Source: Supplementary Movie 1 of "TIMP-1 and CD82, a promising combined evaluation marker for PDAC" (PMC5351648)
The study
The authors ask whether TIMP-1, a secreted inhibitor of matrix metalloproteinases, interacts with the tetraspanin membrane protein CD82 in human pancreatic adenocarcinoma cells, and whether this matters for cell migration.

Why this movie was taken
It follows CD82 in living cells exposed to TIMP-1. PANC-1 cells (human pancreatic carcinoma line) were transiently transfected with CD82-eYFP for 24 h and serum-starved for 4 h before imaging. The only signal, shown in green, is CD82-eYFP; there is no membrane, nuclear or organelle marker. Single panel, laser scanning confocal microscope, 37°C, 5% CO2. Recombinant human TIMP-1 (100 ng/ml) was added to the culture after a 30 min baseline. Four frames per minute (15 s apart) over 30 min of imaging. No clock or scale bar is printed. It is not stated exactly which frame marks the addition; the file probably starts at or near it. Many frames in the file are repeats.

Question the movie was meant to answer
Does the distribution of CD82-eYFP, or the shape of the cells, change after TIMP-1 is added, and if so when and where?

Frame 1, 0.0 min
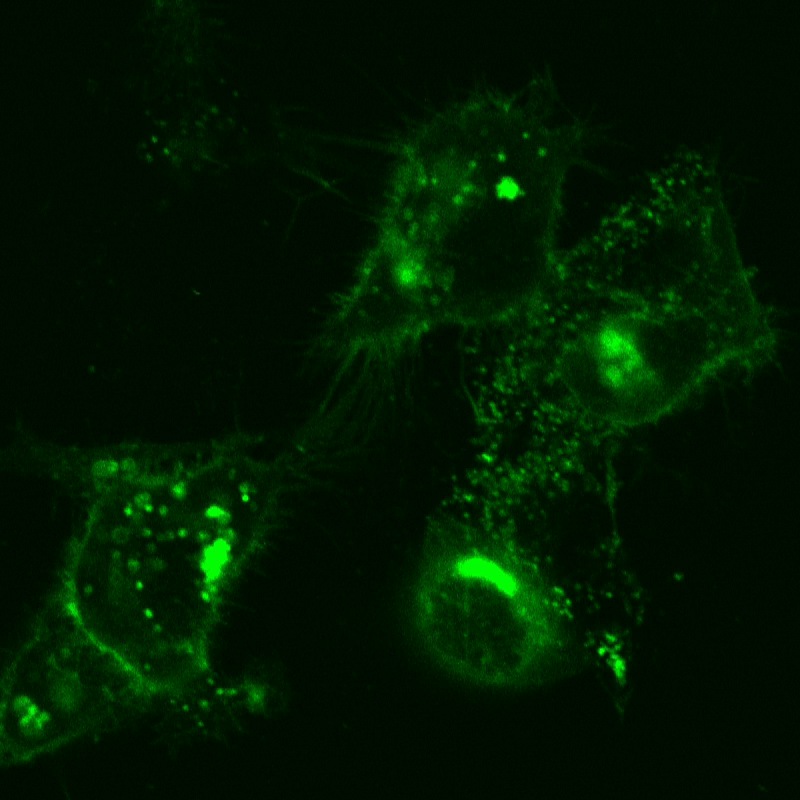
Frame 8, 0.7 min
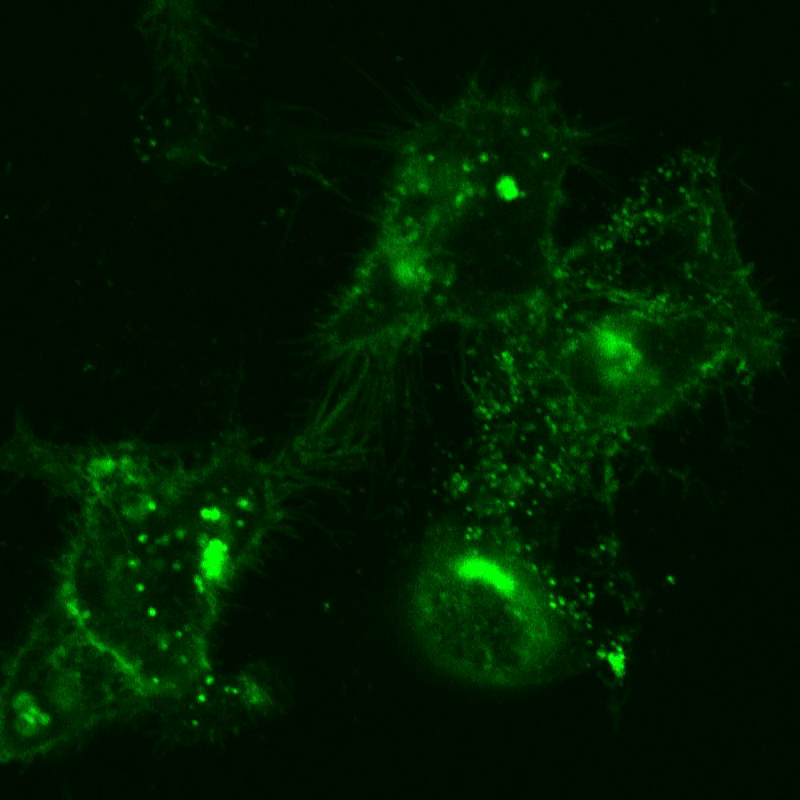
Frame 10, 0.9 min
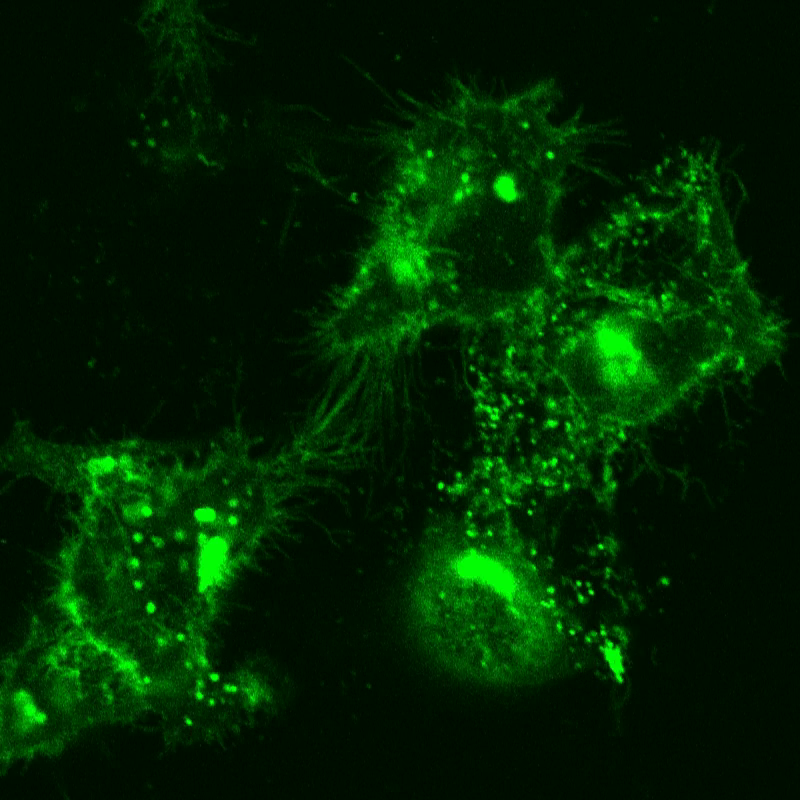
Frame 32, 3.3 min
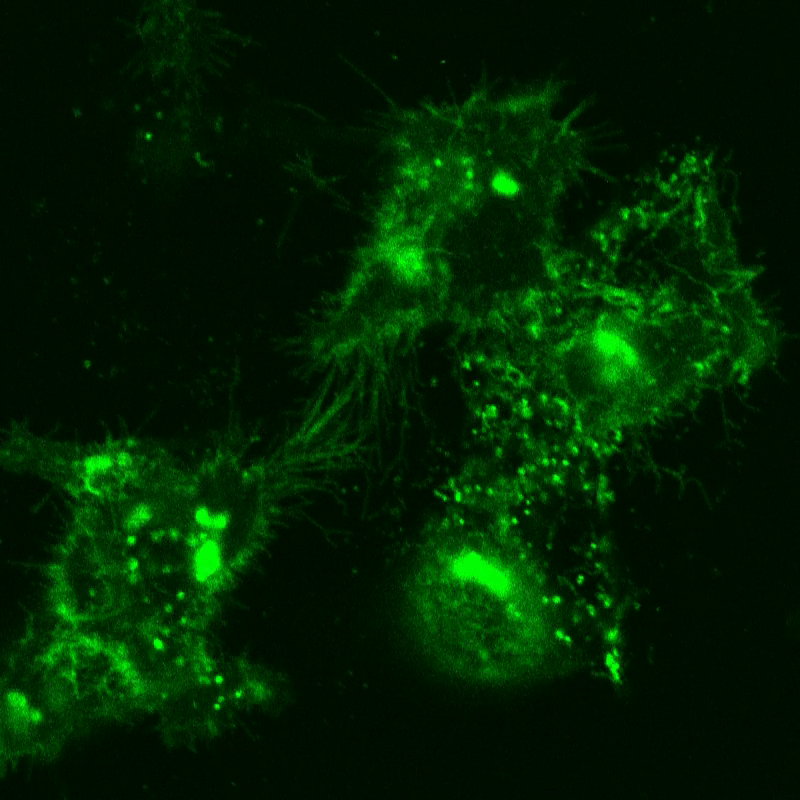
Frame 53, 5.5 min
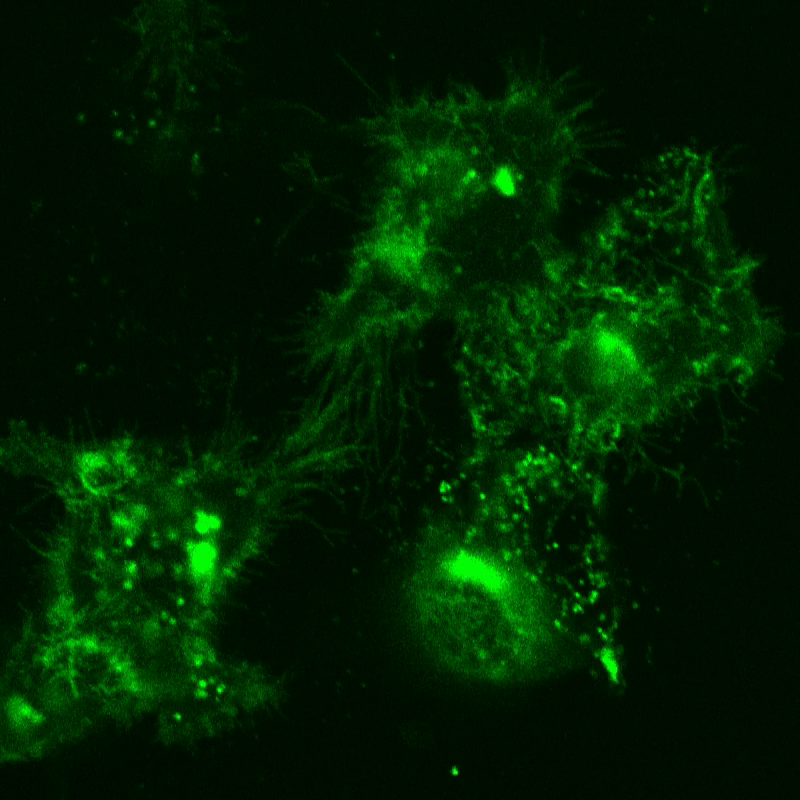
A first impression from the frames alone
A cell or thin sheet carries CD82-eYFP almost only in puncta and may have received it from neighbours. Seen: hundreds of small puncta stay in a bounded territory for 30 min, regroup continually and skirt dark ovals, yet no Golgi-like pool, ER haze or continuous margin can be clearly assigned to it. Neighbouring cells show those pools. Known: tetraspanins are released on extracellular vesicles and in membrane remnants that other cells can take up. Inference: the owner may be an untransfected recipient whose endosomes hold neighbour-derived CD82-eYFP. A weak expresser whose surface signal is below detection, or peripheral cytoplasm of the right-hand cell, is a simpler explanation. If transfer occurs, this cell would respond to TIMP-1 differently from true expressers.

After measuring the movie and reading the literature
Dotted region is ordinary cells, not a recipient
In this one movie, the region that seemed to be a single cell holding only dots of the tagged protein looks like two neighbouring territories with some faint labelled edges and dots about as bright as those in plainly expressing cells, so nothing shows that the protein came from neighbours, although one colour cannot rule it out.

The tests that would decide this, a membrane dye with a z-stack, an endosome marker and a test for local synthesis, cannot be run on one colour and one plane. What follows concerns one field.

The first reader saw a puncta-only cell or sheet and suggested that it had received CD82-eYFP from neighbours. The dots are real, last 30 min and rearrange between images 15 s apart (correlation 0.33-0.47, against 0.78 for a Golgi-like pool). They avoid two stable voids.

The description needs correcting. In the second half a dark seam divides the area. It is as deep as, or deeper than, nearly every random line in the area in 4 of 4 late blocks. It is missing in 2 of 3 early blocks, so it appears, or comes into view, only after about 15 min. I read it as a boundary between two cells. Label is also not confined to dots: the upper territory has a thin line on part of its left edge, and the lower a labelled right strand. The lower one is the weaker case: no Golgi-like pool can be assigned, one edge shows no line, and its void is nearly background.

Are the dots dim, as uptake would predict? They exceed the upper expressing cell's in 38, 33 and 30 of 40 sampled frames for the lower, middle and upper-right areas, but the left expressing cell's in only 24, 11 and 11. They fall within the range of two expressers. From the early brightness step to the end, signal relative to four references falls in 12 of 12 comparisons, so no arrival is seen. Against that, the middle area stays flat from frame 1 relative to the upper cell and rises late. Published uptake of isolated vesicles is low-yield (PMC7994380) and hard to see by GFP (PMC4990884), which is indirect evidence.

I favour ordinary endocytic CD82-eYFP in thin parts of expressing cells (about 75%). CD82 is known to move between surface and endosomes (cited in PMC3522597). Organelle identity and cell ownership are inferred. Transfer before imaging stays possible, about 8%.

The source paper shows these dots in Figure 4f and its supplement and counts them across the field as TIMP-1-induced. It does not assign them to cells. Its 0-min panel has few dots: another plane, or a true earlier state, which would favour the paper. Dots are already there in frame 1. The field brightens about 1.5-fold between frames 8 and 10; my count there rises from 370 to 756 at fixed threshold and to 461 when scaled. Some real rise is not excluded.

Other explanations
1. Peripheral cytoplasm of the right-hand and round cells only (inside the 75%, not separable). For: the round cell's taper reaches the tip cluster. Against: an inner arc in the paper's 0-min panel seems to divide the Golgi cell from the body with the upper void.
2. Untransfected recipients with neighbour-derived protein before or during imaging, about 8%. For: adjoining expressers; no assigned Golgi pool in the lower territory; late relative rise in the middle territory; a faint dotted area also in the TIMP-2 still. Against: dots within the brightness range of 2 expressers; no net gain in 12 of 12 comparisons from the step to the end; few free bright particles (0.5-2.5 per frame). None of these excludes earlier transfer.
3. TIMP-1-triggered endocytosis as the main origin (paper's reading), about 14%. For: the 0-min panel has few dots, which may be a true earlier time and not another plane; the paper's count stays flat with TIMP-2. Even gain-scaled, spots rise 370 -> 461. Against: dots are present in frame 1; much of the jump coincides with the brightness step (fixed threshold 370 -> 756). This can coexist with the favoured view.
4. Remnants on the glass, about 3%. Against: rapid regrouping within stable bounds.

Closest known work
Nearest: PMC5351648 (source, opened): the same puncta in the same field, read as endocytosis after TIMP-1. Left as new: only that the dotted area divides in two late in the movie; not a biological finding.
PMC3522597 (opened, passages): cites earlier work that CD82 traffics between plasma membrane and endosomes/lysosomes; same explanation, Du145 cells.
PMC8289845 (opened, passages): tagged CD63 and CD9 pass through surface and late endosomes in HeLa; not CD82.
PMC4990884 (opened, passages): CD63-GFP vesicles reach endocytic organelles of recipient fibroblasts in 10-11 h, but GFP itself was hard to follow; isolated serum vesicles, not neighbours.
PMC7994380 (opened, passages): vesicle uptake low-yield, about 1% at 1 h in HeLa; isolated vesicles with other cargo, so only indirect here.
PMC10192366 (opened, passages): CD9/CD63 not required for vesicle uptake or delivery.
Not opened, listing only: PMC3167827, PMC2806835, PMC10120322.

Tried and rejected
Seam against random lines: passes late (4 of 4 blocks), fails in 2 of 3 early blocks. Dim-dot test for a recipient: dots brighter than the upper cell's, but about equal to or below the left cell's. Net gain: none from step to end in 12 of 12, but flat from frame 1 and rising late for the middle territory against the upper cell. Void as nucleus: inconclusive for the lower one. Lower upper-left margin: no line. Focus proxies: confounded by filopodial loss. Gain or focus at the step: background noise and contrast favour gain, not proved. Eight title/abstract searches found no report of a CD82-eYFP puncta-only recipient.

